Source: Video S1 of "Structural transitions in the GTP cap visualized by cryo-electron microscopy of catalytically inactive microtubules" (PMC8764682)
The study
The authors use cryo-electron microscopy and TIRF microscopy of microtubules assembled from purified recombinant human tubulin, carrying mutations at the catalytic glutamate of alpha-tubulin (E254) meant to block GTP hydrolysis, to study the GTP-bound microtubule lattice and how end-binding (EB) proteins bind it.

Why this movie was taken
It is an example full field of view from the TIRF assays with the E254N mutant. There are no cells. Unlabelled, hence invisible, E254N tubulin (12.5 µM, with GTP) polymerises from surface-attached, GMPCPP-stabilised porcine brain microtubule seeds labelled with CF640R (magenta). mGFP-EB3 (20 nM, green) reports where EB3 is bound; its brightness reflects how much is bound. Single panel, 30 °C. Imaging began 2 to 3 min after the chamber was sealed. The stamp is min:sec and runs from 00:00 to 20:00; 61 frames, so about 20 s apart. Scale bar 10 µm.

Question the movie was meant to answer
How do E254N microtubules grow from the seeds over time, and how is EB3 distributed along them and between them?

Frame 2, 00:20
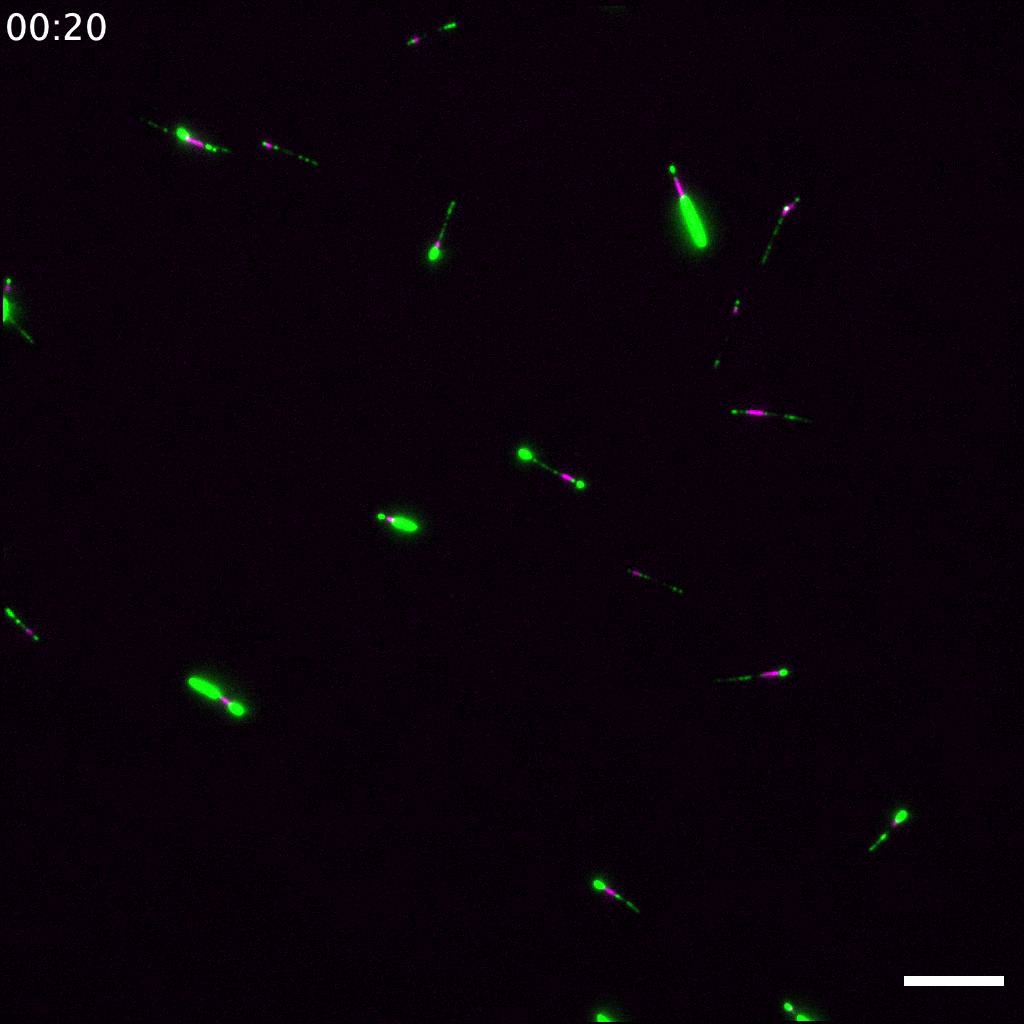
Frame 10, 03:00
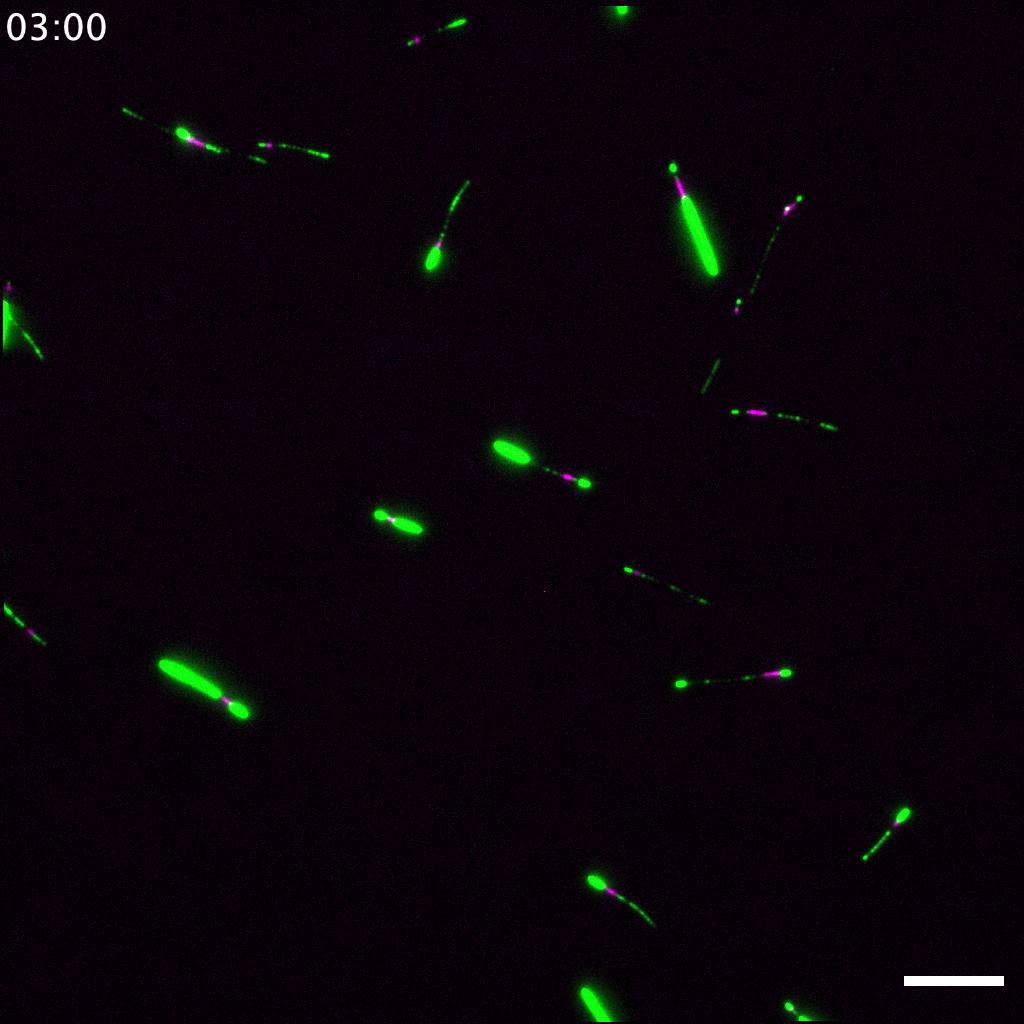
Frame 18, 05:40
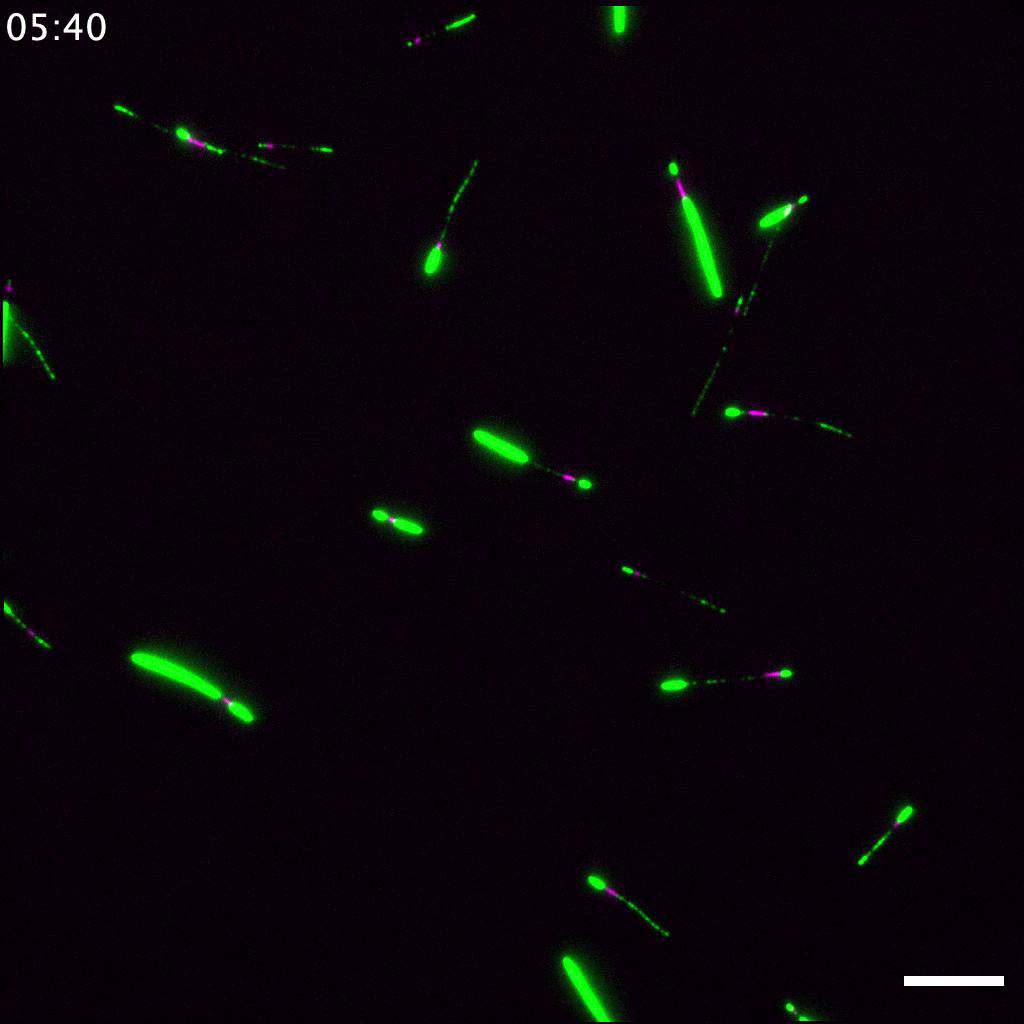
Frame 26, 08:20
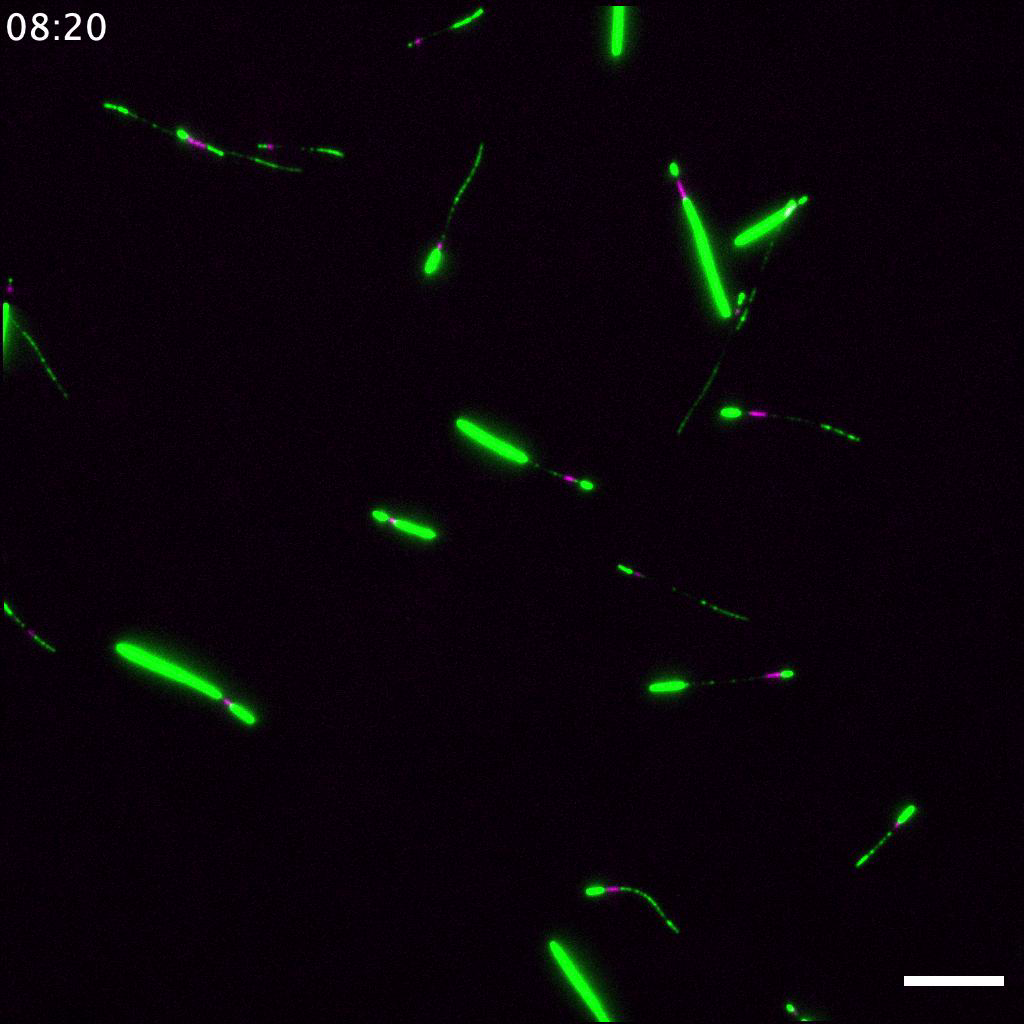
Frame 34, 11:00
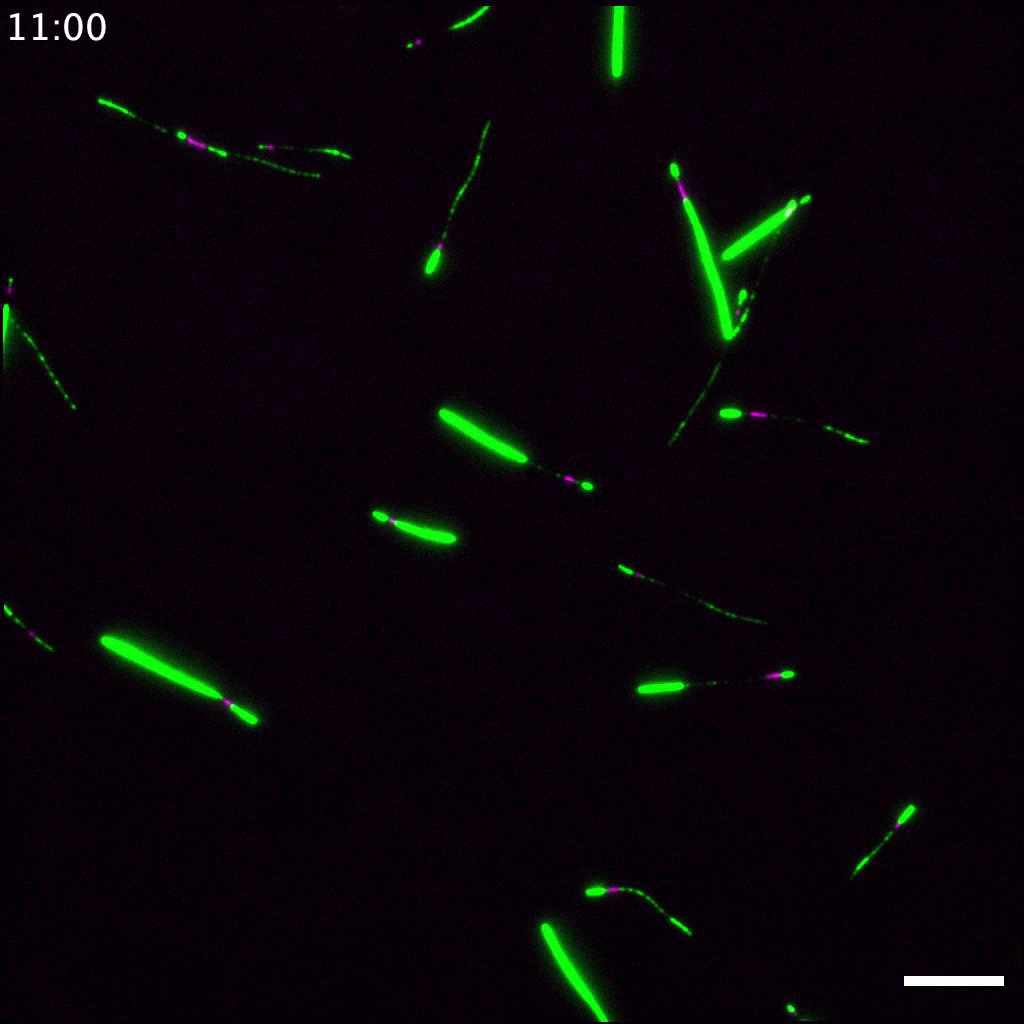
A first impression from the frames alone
The EB3-dense state is passed on only outward, at the growing tip; its border never advances into older sparse lattice. Seen: the two dense patches lengthen outward for 17-20 min while their inner borders stay put or recede slightly, and the older lattice toward each seed stays sparse or empties. Inference: incoming tubulin copies the conformation, or perhaps the protofilament architecture, already at the tip, and that structure is kinetically trapped behind it. Outside this movie, my earlier summary records that the study's companion movie shows seedward spread at 40 nM EB3 and retreat at 5 nM. So 20 nM may lie close to a balance where borders hardly move. A fixed architectural difference, such as protofilament number, would not readily allow spread and retreat, so the comparison separates two models.

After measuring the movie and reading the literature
Bright microtubule segments keep a nearly fixed border
In this movie, once the growing end of a mutant microtubule starts binding much EB3, new growth stays bright while the border with the older dim part hardly moves, which is the paper's own published "stable boundary".

What could not be tested comes first: the display data are saturated, there is no dose change on one microtubule and no structure across a border, so any mechanism here is inference.

The observation holds. Two microtubules carry a very EB3-rich outer segment that lengthens at the tip while its inner border stays nearly still. On the central one the halo-corrected border moves 0.15 µm in about 17 min while the tip advances about 13 µm. On the right-hand one a bright spot appears at the tip at 02:40-03:00, growth nearly stalls after frame 41, and the border retreats about 0.7 µm. The stage is steady. The central recession seen by eye is mostly a shrinking halo. Seven more microtubules have borders with net moves of -0.3 to +0.9 µm. So 8 of 9 borders in this field end at or outward of where they began, and one ends 0.3 µm seedward, within the error of swinging microtubules.

Some measurements went the other way. The lowest thresholds give a brief seedward excursion on the right microtubule, probably halo over-correction. Seeds shift about 0.5 µm, so seed-relative positions are less certain. The inner lattice fades, and bleaching was not excluded.

The method detects motion: in Movie S3 one border moves outward about 5.3 µm in 12 min at 5 nM and one moves seedward about 3.7 µm in 6.7 min at 40 nM. The S3 20 nM example is this same right-hand microtubule turned 180°, so the other movies give no independent repeat.

The paper reports all of this: a sudden switch at the growing end that persists, immobile or moving borders, and a slow cooperative transformation promoted by EB3. Figure 2B-D plots it and 2F counts it; at 20 nM about 16% of 57 microtubules have a stable boundary, with a small share shifting each way. That small dim-to-bright share contradicts 'never' as a general statement at 20 nM. The nearest other paper opened (PMC11893814) repeats the cooperativity reading. Nothing biological is left as new.

The interpretation is partly supported. Outward persistence is seen. Copying by incoming tubulin is inferred, and 'trapped' versus 'near balance' cannot be separated. Fixed protofilament number is disfavoured by two moving borders in S3, not excluded for still ones.

One weak lead: 2 of 9 microtubules lay a dimmer band between brighter ones, at odds with the paper's statement that the reverse switch was not observed. They are weaker segments, and I give it 20%.

Overall: real, measured, already published.

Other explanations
1. Fixed architecture (protofilament or start number). For: still borders in this field. Against: borders sweep through existing lattice in S3, 1 MT each way, and the paper found no prominent 4-start E254N population. No structure was measured at any border here, so about 15% for these MTs.
2. A second MT sliding or bundling. Against: in the right MT the patch begins as a tip spot and lengthens from a fixed inner end, with no seed arriving; the central patch is already present at frame 1, so its start is not seen. About 5%.
3. Saturation or halo. It explains most of the central MT's apparent recession (about 70%) but not the border (under 3%).
4. Bleaching or EB3 depletion. Not excluded as the cause of the dim lattice emptying and halo shrinking, or of part of the small outward bias; it does not make a sharp border.

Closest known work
PMC8764682 (source, opened): the same result, and in Movie S3 the same right-hand microtubule. Left over: border displacements in µm (not stated in the passages read) and the identity of the S3 middle MT with this movie; neither is a biological novelty.
PMC11893814 (opened, passages): recalls extended E254N segments as evidence of lattice cooperativity and shows 5-10% E254Q removes segmentation; no border tracking in the passages read.
PMC7018511 (not opened; abstract): EBs bind the GTP conformation with high affinity, using hydrolysis-blocked tubulin.
PMC9788831 (not opened; abstract): seam number and location vary within single MTs, relevant to rival 1.

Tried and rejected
Raw threshold edges as a measure of recession: rejected, halo shrinkage moves them. Stage drift: rejected. S3 middle as a repeat: rejected, same MT. Seedward advance in the rest of the field: step fits in 7 MTs found 0.3 µm in one (N) and none in six; the threshold method finds a clear advance in the 40 nM row of S3, but the step fit itself was not run on that positive control. Of 12 extra kymographs, five (top, big, UR, botL, NE-SW) had no outer dim/bright border to measure; the bending lower MT (bot-E) is usable only from about frame 22. Searches gave no closer result among titles and abstracts.

